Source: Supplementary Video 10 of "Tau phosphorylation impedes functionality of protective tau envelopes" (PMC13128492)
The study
The authors study how tau, a microtubule-associated protein, binds microtubules, either as independent molecules or cooperatively in cohesive layers called envelopes, and whether tau phosphorylation affects this. They use purified proteins and living cells.

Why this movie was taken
It is the control (full-length tau, no added kinase) in a live-cell test in which the medium is changed from regular medium to the same medium adjusted to pH 8.4, to disturb tau–microtubule binding. Other movies show truncated tau, or tau with the kinase Cdk5/p25. An IMCD-3 cell (mouse kidney collecting duct line) overexpresses GFP–tau and mScarlet–tubulin. Left panel: GFP–tau; right panel: mScarlet–tubulin (microtubules), same field, both in greyscale. TIRF imaging at 37 °C, one frame every 20 s for 10 min; the printed clock runs from -1.00 to 9.00 min, with the medium change at 0 min. Scale bar 5 µm.

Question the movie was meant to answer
Does the distribution of tau along microtubules change after the switch to pH 8.4, how does it behave over the following minutes, and do the microtubules themselves change?

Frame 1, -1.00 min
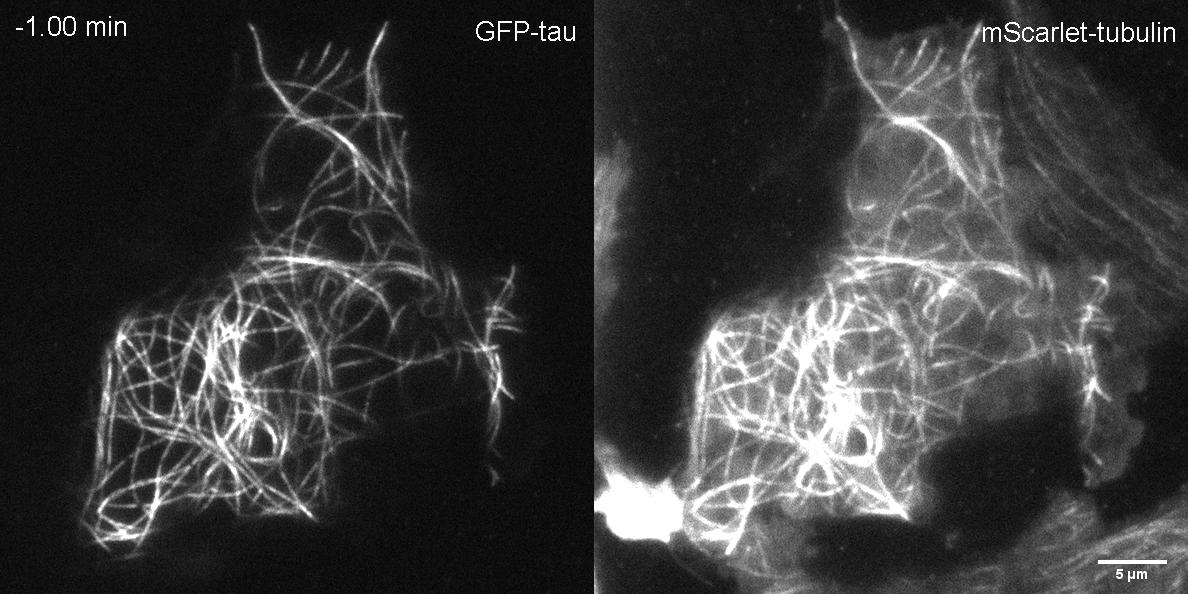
This kidney epithelial cell carries its microtubules, hollow polymers of αβ-tubulin that grow and shrink mainly at their ends, with an excess of tau. Tau binds along the outside of the lattice through its repeat region, partly by electrostatic attraction to tubulin's acidic surface. In vitro, tau molecules can bind independently and exchange quickly, or join into cohesive envelopes that cover stretches of lattice and limit access by severing enzymes and some motors. The switch to pH 8.4 will probably raise cytosolic pH and weaken tau's binding, testing whether coverage thins uniformly or breaks into patches.

Before the switch, tau decorates nearly every microtubule resolved near the basal membrane, without obvious gaps, and the tau pattern closely matches the tubulin pattern. Tau is scarce between filaments, so most of it in the TIRF layer is bound, whereas tubulin also gives a cytoplasmic haze, probably from unpolymerised dimers. The brightest strands and loops carry high signal in both channels, so they are probably bundled or crossing microtubules, perhaps promoted by tau overexpression. Neighbouring cells show tubulin but almost no GFP–tau. Continuous decoration alone cannot separate envelopes from dense independent binding; the response to the challenge may.

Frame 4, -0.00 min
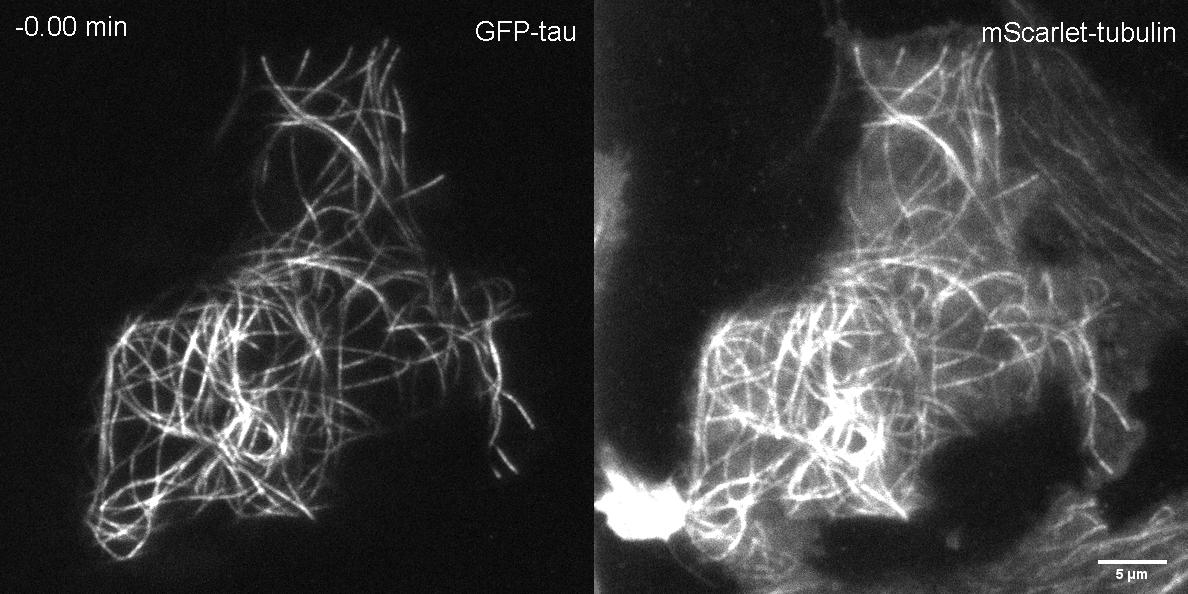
In the last minute before the medium change, the microtubule array keeps rearranging while tau stays on it, which sets the baseline for the challenge. The strong arched bundle between the upper extension and the cell body bends and spreads into finer strands, and filaments in the right-hand lobe shift and curve. Motor-driven sliding and buckling, with some polymerisation, probably drive this, although filaments moving into or out of the thin TIRF layer could also contribute.

Tau follows these changes filament by filament, with no lasting gaps. In the right lobe, a short branch already present at -1.00 min advances about 2.5 µm in the minute, with tau close to its tip throughout; growth or sliding could give that speed. A second filament, from the side of the upper extension, says more: at -0.67 min tubulin already reaches well outward while tau stops about 1 µm short of its tip, and by -0.33 min tau runs to the end. Tau therefore probably loads new lattice within about 20 s, unless the filament moved between the two exposures. Tau between filaments remains scarce, so binding still looks strong, and later movement of microtubules alone should not be read as a pH effect.

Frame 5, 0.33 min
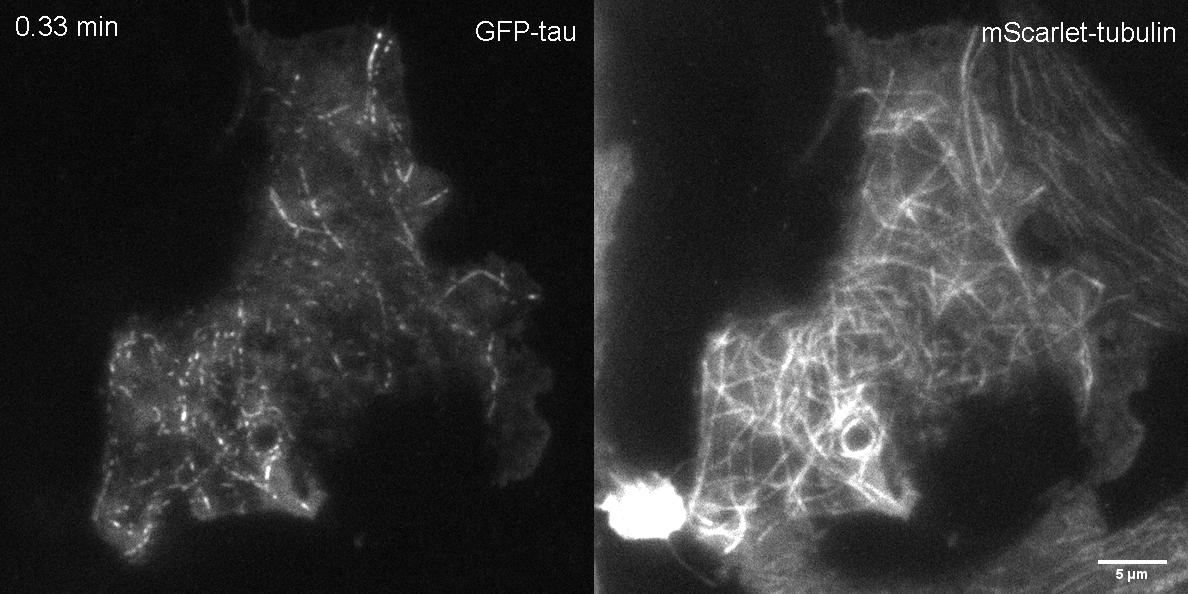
Within 20 s of the switch, tau has left most of the lattice and persists only in separate patches. The share of resolved microtubule length carrying clear tau falls from about 80% to about 33%, as dots and dashes mostly under 1 µm with a few stretches several micrometres long, while tubulin continues through many gaps. Tau haze between filaments more than doubles and fills the cell out to its thin margins, while tubulin haze falls, so much of the lost tau is unbound in cytosol, not bleached or merely blurred.

Deprotonation of histidines in tau's repeats probably weakens binding; in other work, higher pH lowers tau's microtubule affinity. Independently bound tau should leave quickly, whereas neighbour contacts would hold tau in envelopes. The sharp-edged patches fit that better than uniform thinning. Bundling alone explains them poorly, because the bright tubulin ring lost most of its tau.

The microtubule network survives but is rearranged, and its filaments lose about a third of their tubulin contrast, more than in neighbouring cells. The lowest branches in the right lobe no longer reach its tip, whereas an upper filament still reaches the margin with a tau patch at its end. Some depolymerisation, or movement out of the TIRF layer, may therefore contribute.

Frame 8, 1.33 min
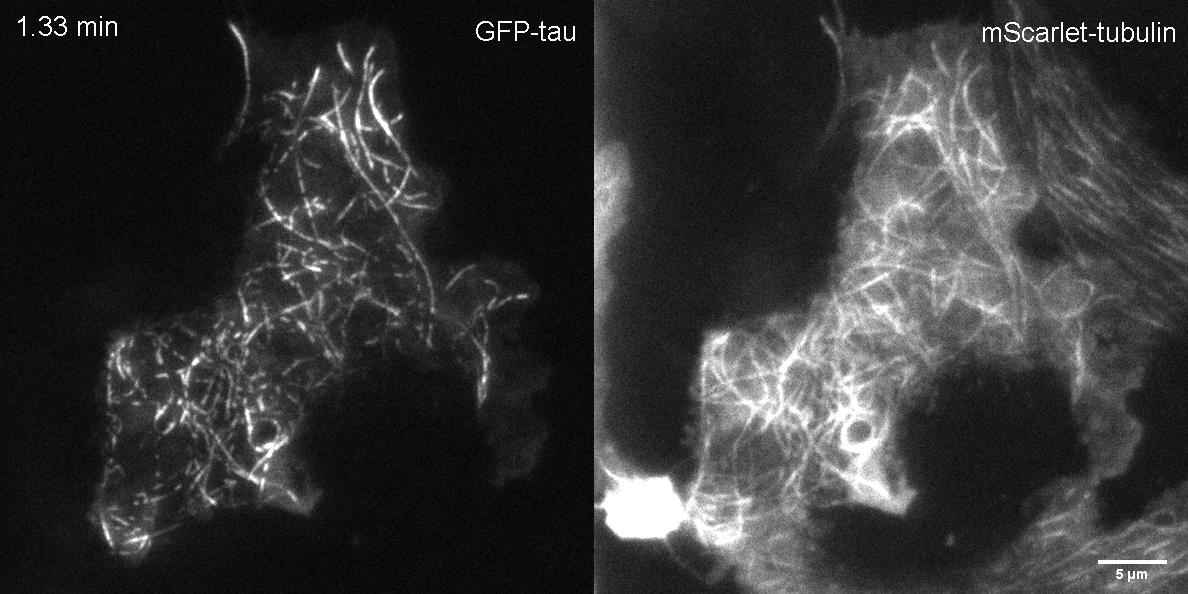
Tau is returning to the microtubules even though the pH 8.4 medium is still on. The sparse patches lasted through 0.67 min, a few strands refilled by 1.00 min, and within the next 20 s tau reloaded much of the network. The filament beside the top of the extension, the long strand running down from it and the tubulin-rich ring all regain tau, while the cytosolic tau haze falls. Free tau is therefore rebinding. Microtubules in this cell and its neighbour also sharpen at 1.33 min, so refocusing probably exaggerates the last jump, and some of the earlier dimming of tubulin may have been optical.

Recovery is uneven: the extension has long, nearly continuous tau stretches, whereas the lower body keeps many short segments with gaps. Surviving patches may be extending cooperatively, but the moving filaments and 20 s interval hide edge growth. The cell's acid–base transporters have probably begun to restore cytosolic pH, strengthening tau binding again; pH is not measured here.

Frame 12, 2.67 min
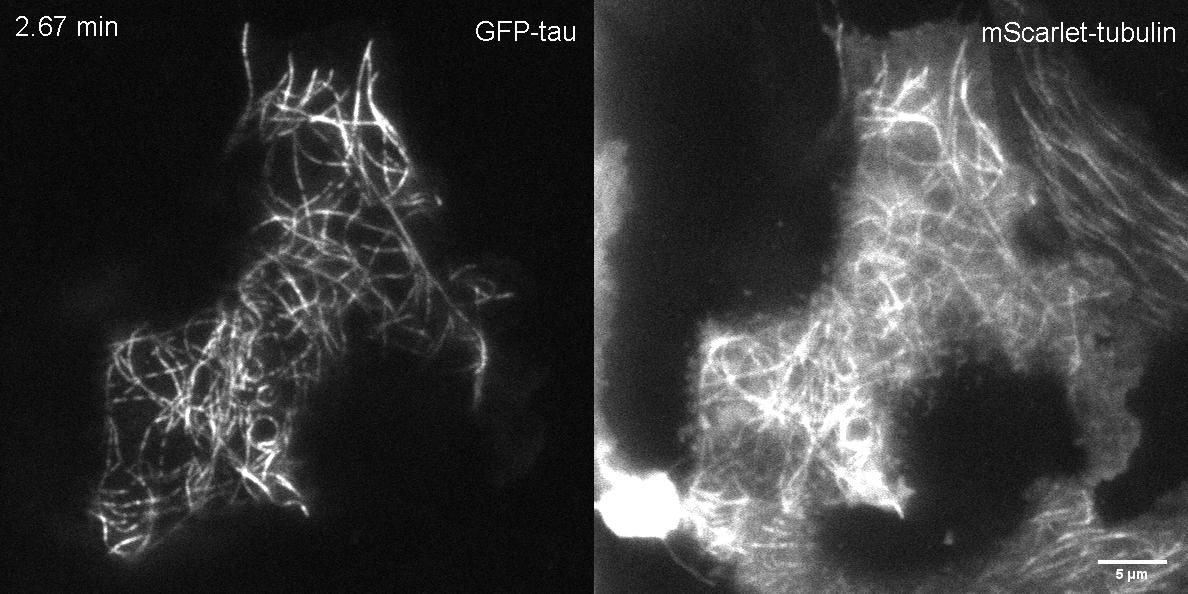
Tau has re-covered most of the microtubule array within about 2.7 min, with the pH 8.4 medium still on, so its release was transient. Most strands are still broken into dashes at 1.67 min. Tau then fills many gaps from 2.00 min, and by 2.67 min long, nearly continuous strands run through the extension and lower body. Tau haze in the right lobe and lower corner has almost vanished, as expected if the free pool has rebound.

The new coat is uneven: brighter stretches sit on dimmer but continuous tau, and the long strand leading to the right lobe is now faint along much of its length. Sparser, independently bound tau probably fills lattice between denser stretches, although bundling could also create bright segments. Recovering cytosolic pH remains the likely driver.

Microtubules persist but keep sliding and bending, and the tubulin ring has become thinner. Tubulin filaments look less distinct against haze in mid-body while tau strands there are clear, so this is not good evidence of depolymerisation.

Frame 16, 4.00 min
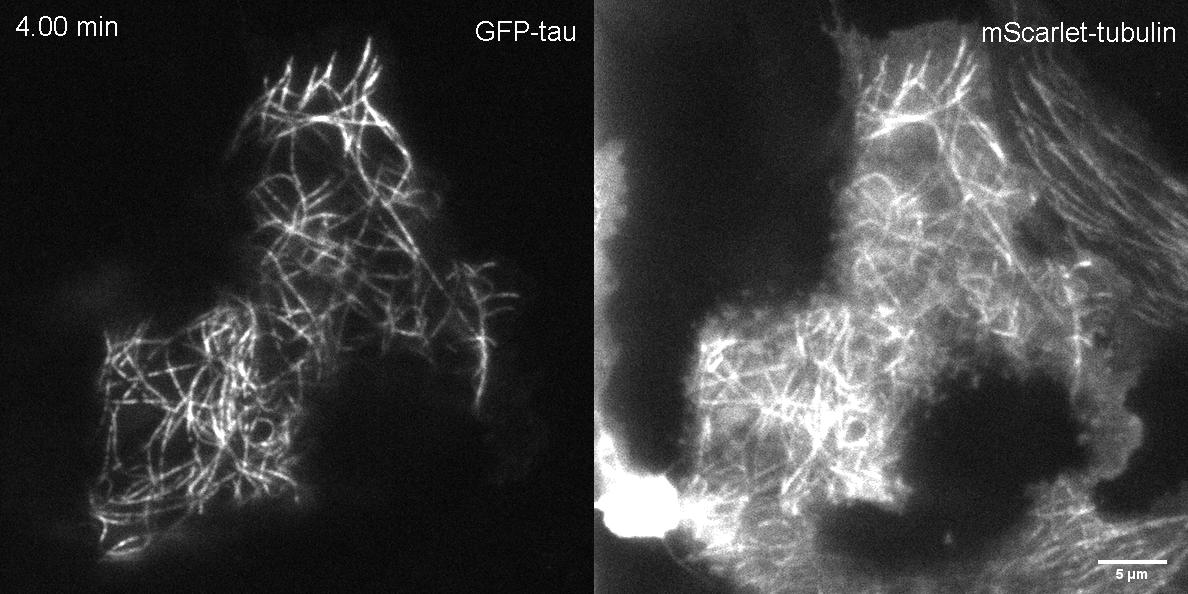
Tau has moved from refilling to holding a nearly continuous coat, and it now follows a moving microtubule array much as it did before the switch. Many dashed strands in the lower body become longer lines by 3.33 min, and by 4.00 min tau-coated arcs run along its lower edge. Tau haze stays low, so rebinding has probably almost finished and release and rebinding are roughly balanced. Intensity still varies along strands, and the lower part of the strand to the right lobe remains faint, so coverage is not uniform.

Microtubules in the extension gather into a forked bundle, and short side filaments in the right lobe become clear in both channels, arguing against progressive network loss. The coated filament beside the extension fades after 3.00 min, and the pointed lower corner retracts by 4.00 min, so tau coating does not fix the array in place. Sliding, shortening or exit from the TIRF layer could explain the lost filament.

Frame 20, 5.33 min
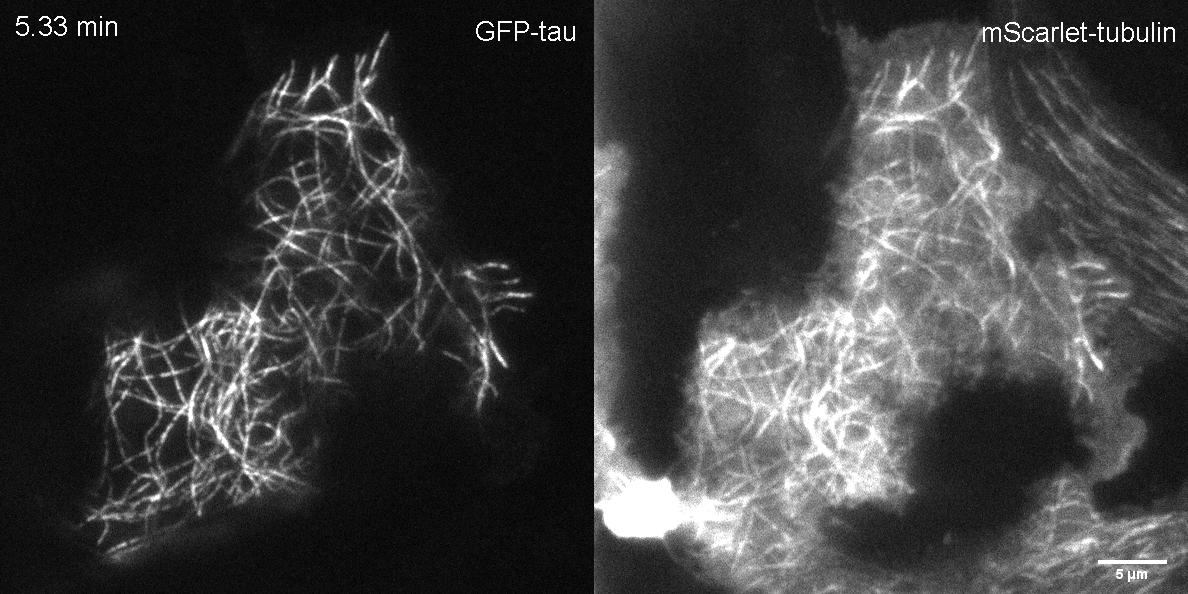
Tau now holds its coat while the microtubules keep moving, so the system has probably settled into a new balance of release and rebinding, still in pH 8.4 medium. Tau haze between filaments stays low and no second wave of patches appears, as expected if the affinity restored earlier is being maintained. Bright stretches still alternate with dimmer ones, and the strand to the right lobe is thin but traceable into it, so denser and sparser binding probably coexist.

Microtubules in the forked bundle of the extension partly separate, and a bright strand at its right margin bends sharply from 4.33 min, consistent with buckling under compression. In the right lobe, the side filaments reach farther outward, and a new branch lengthens by about 1 µm between 4.67 and 5.33 min. Tau marks the branch close to its tip, so either tau loads new lattice quickly or a coated filament slides out. Both argue against continuing network loss.

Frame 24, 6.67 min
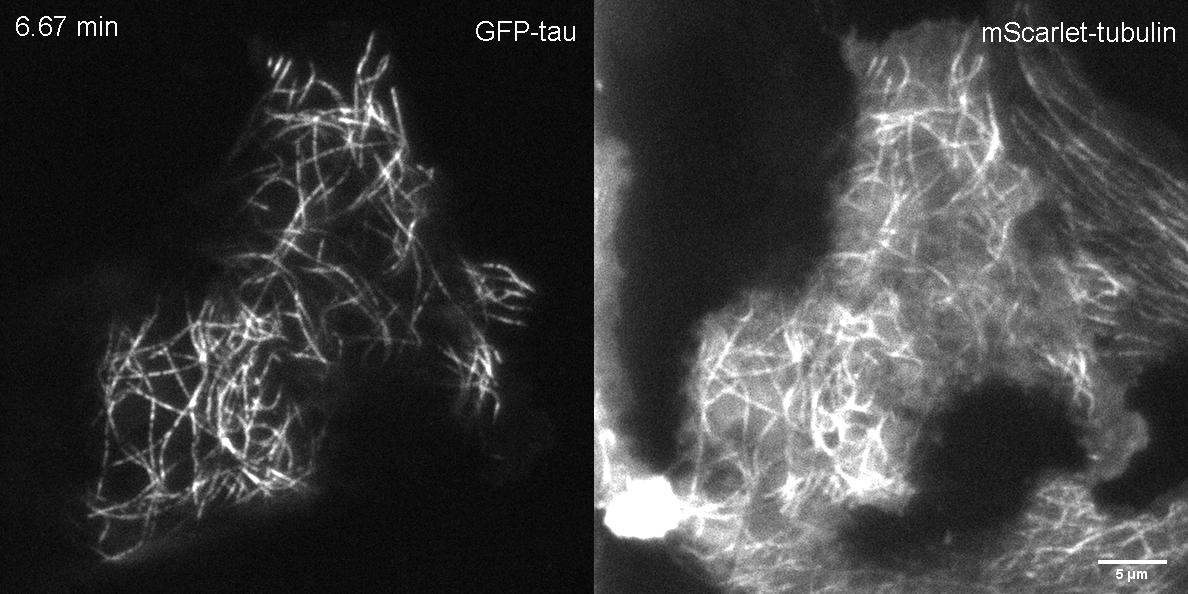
Tau holds its restored coat while the microtubules beneath it reorganise, so the changes now come mainly from the filaments rather than from tau's affinity. The long strand to the right lobe is continuous at 5.67 min, breaks up in both channels at 6.00–6.33 min, then is traced again by a thin, faint line of tau at 6.67 min. During the early pH response, tau left while tubulin continued through the gaps. Here both signals go together, and a blurred, tau-carrying arc crosses the gap while it is open, so part of a microtubule has probably lifted away from the coverslip and settled back. Severing and replacement by another filament remain possible.

The bent bundle at the extension's right margin sharpens into a V by 6.00 min, then relaxes into a smooth arc by 6.67 min as its lower arm fades. Motor forces probably buckled it, and release or loss of that arm could have relieved the compression. In the right lobe, the lower filaments splay into a tuft and the side filaments curve together. Tau follows these moves, still with brighter segments, and cytosolic haze stays low, so there is no sign of a second release.

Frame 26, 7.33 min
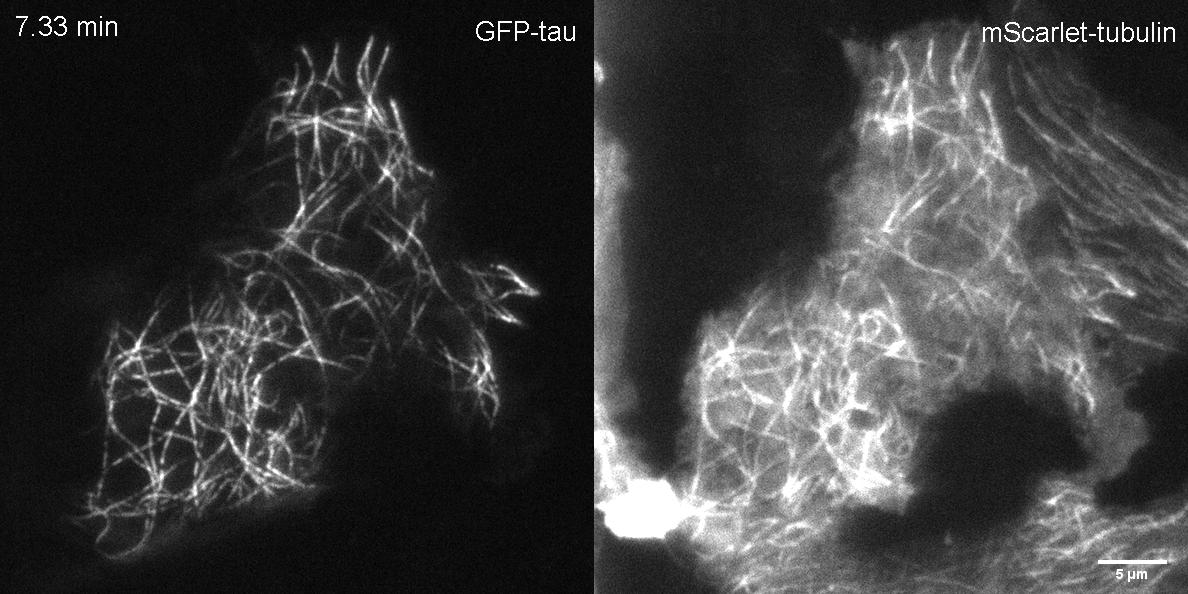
Microtubules keep sliding and bending under a tau coat that stays in place, so the balance restored after the pH challenge still holds. The strand to the right lobe is clearly tau-coated and continuous again by 7.00 min, which supports return to the TIRF layer or quick replacement rather than lasting loss. In the upper extension, the arc at the right margin straightens. In the mid-body, a long strand running down toward the right becomes clear in tubulin by 7.00 min and persists at 7.33 min, with tau along it. Polymerisation could add such lattice, but sliding or settling into the TIRF layer is equally possible.

At the top of the lower body, microtubules curl into loops about 1–2 µm across, clearest in tubulin. Isolated microtubules are far too stiff to bend this tightly by thermal motion, so motors probably push them against anchored or obstructed segments.

Tau still shows fine, beaded variation along many strands, but cytosolic haze stays low and the sparse patches of the early response do not return.

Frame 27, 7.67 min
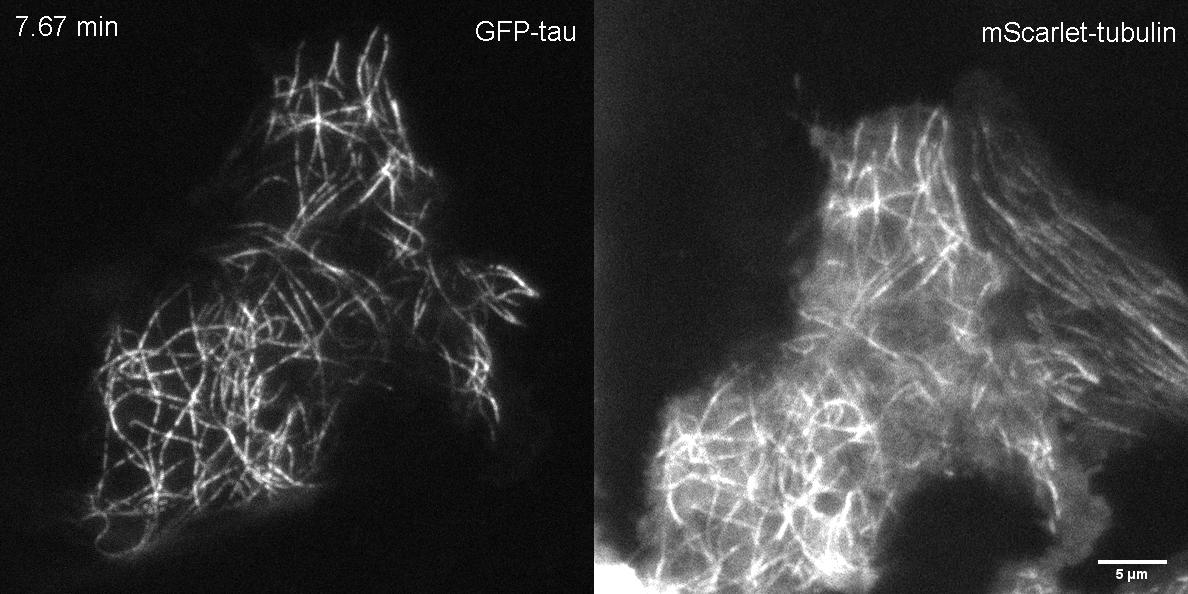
Tau keeps its restored coat while individual microtubules bend and slide, so the balance of release and rebinding holds. The cell itself has not moved: the whole tubulin view, neighbours included, jumps by about 6.6 µm while the tau view stays put, so this is lost registration between channels, and strands must now be matched by shape.

Allowing for that offset, the tight microtubule loop at the top of the lower body is now enclosed by a broader arch roughly 4 µm across. The curled segment has probably been pushed outward or partly uncoiled by motors, although a second filament entering the TIRF layer could also form the arch. In mid-body, tau marks several arcs running side by side toward the right, and the strands at the extension's right margin rearrange again.

Tau still varies along these strands, but haze stays low and no widespread gaps open, so the microtubule rearrangement is not accompanied by renewed tau release.

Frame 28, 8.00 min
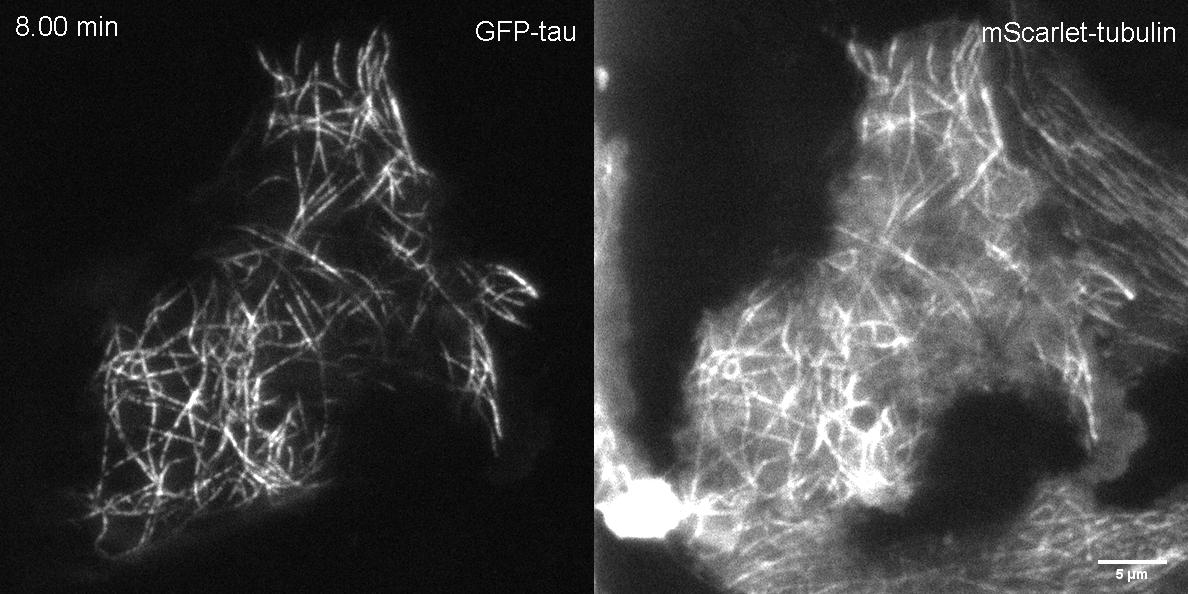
Tau keeps its restored coat while the microtubules continue to slide and bend beneath it. The tubulin view has moved back into register with tau, confirming that the previous jump was optical, and filaments can again be matched directly.

In the lower body, the broad microtubule arch flattens within 20 s, leaving a smaller closed curve at its right end. Near the left margin, a tangled crossing resolves into a ring about 1 µm across. Such tight curvature again points to motors pushing held segments, although overlapping filaments could imitate a closed ring.

At the extension's top-left corner, a coated strand now reaches about 3 µm farther outward. It appears in tubulin and tau together, with no clear tubulin filament there at 7.67 min, so a coated filament probably slid in or settled into the TIRF layer, or new polymer was coated within 20 s. In the right lobe, the lower filaments gather into a tapered bundle, and its main coated branch reaches about 1 µm farther down.

Tau remains beaded, but haze between filaments stays low and widespread gaps do not reopen, so nothing suggests that its affinity has fallen again.

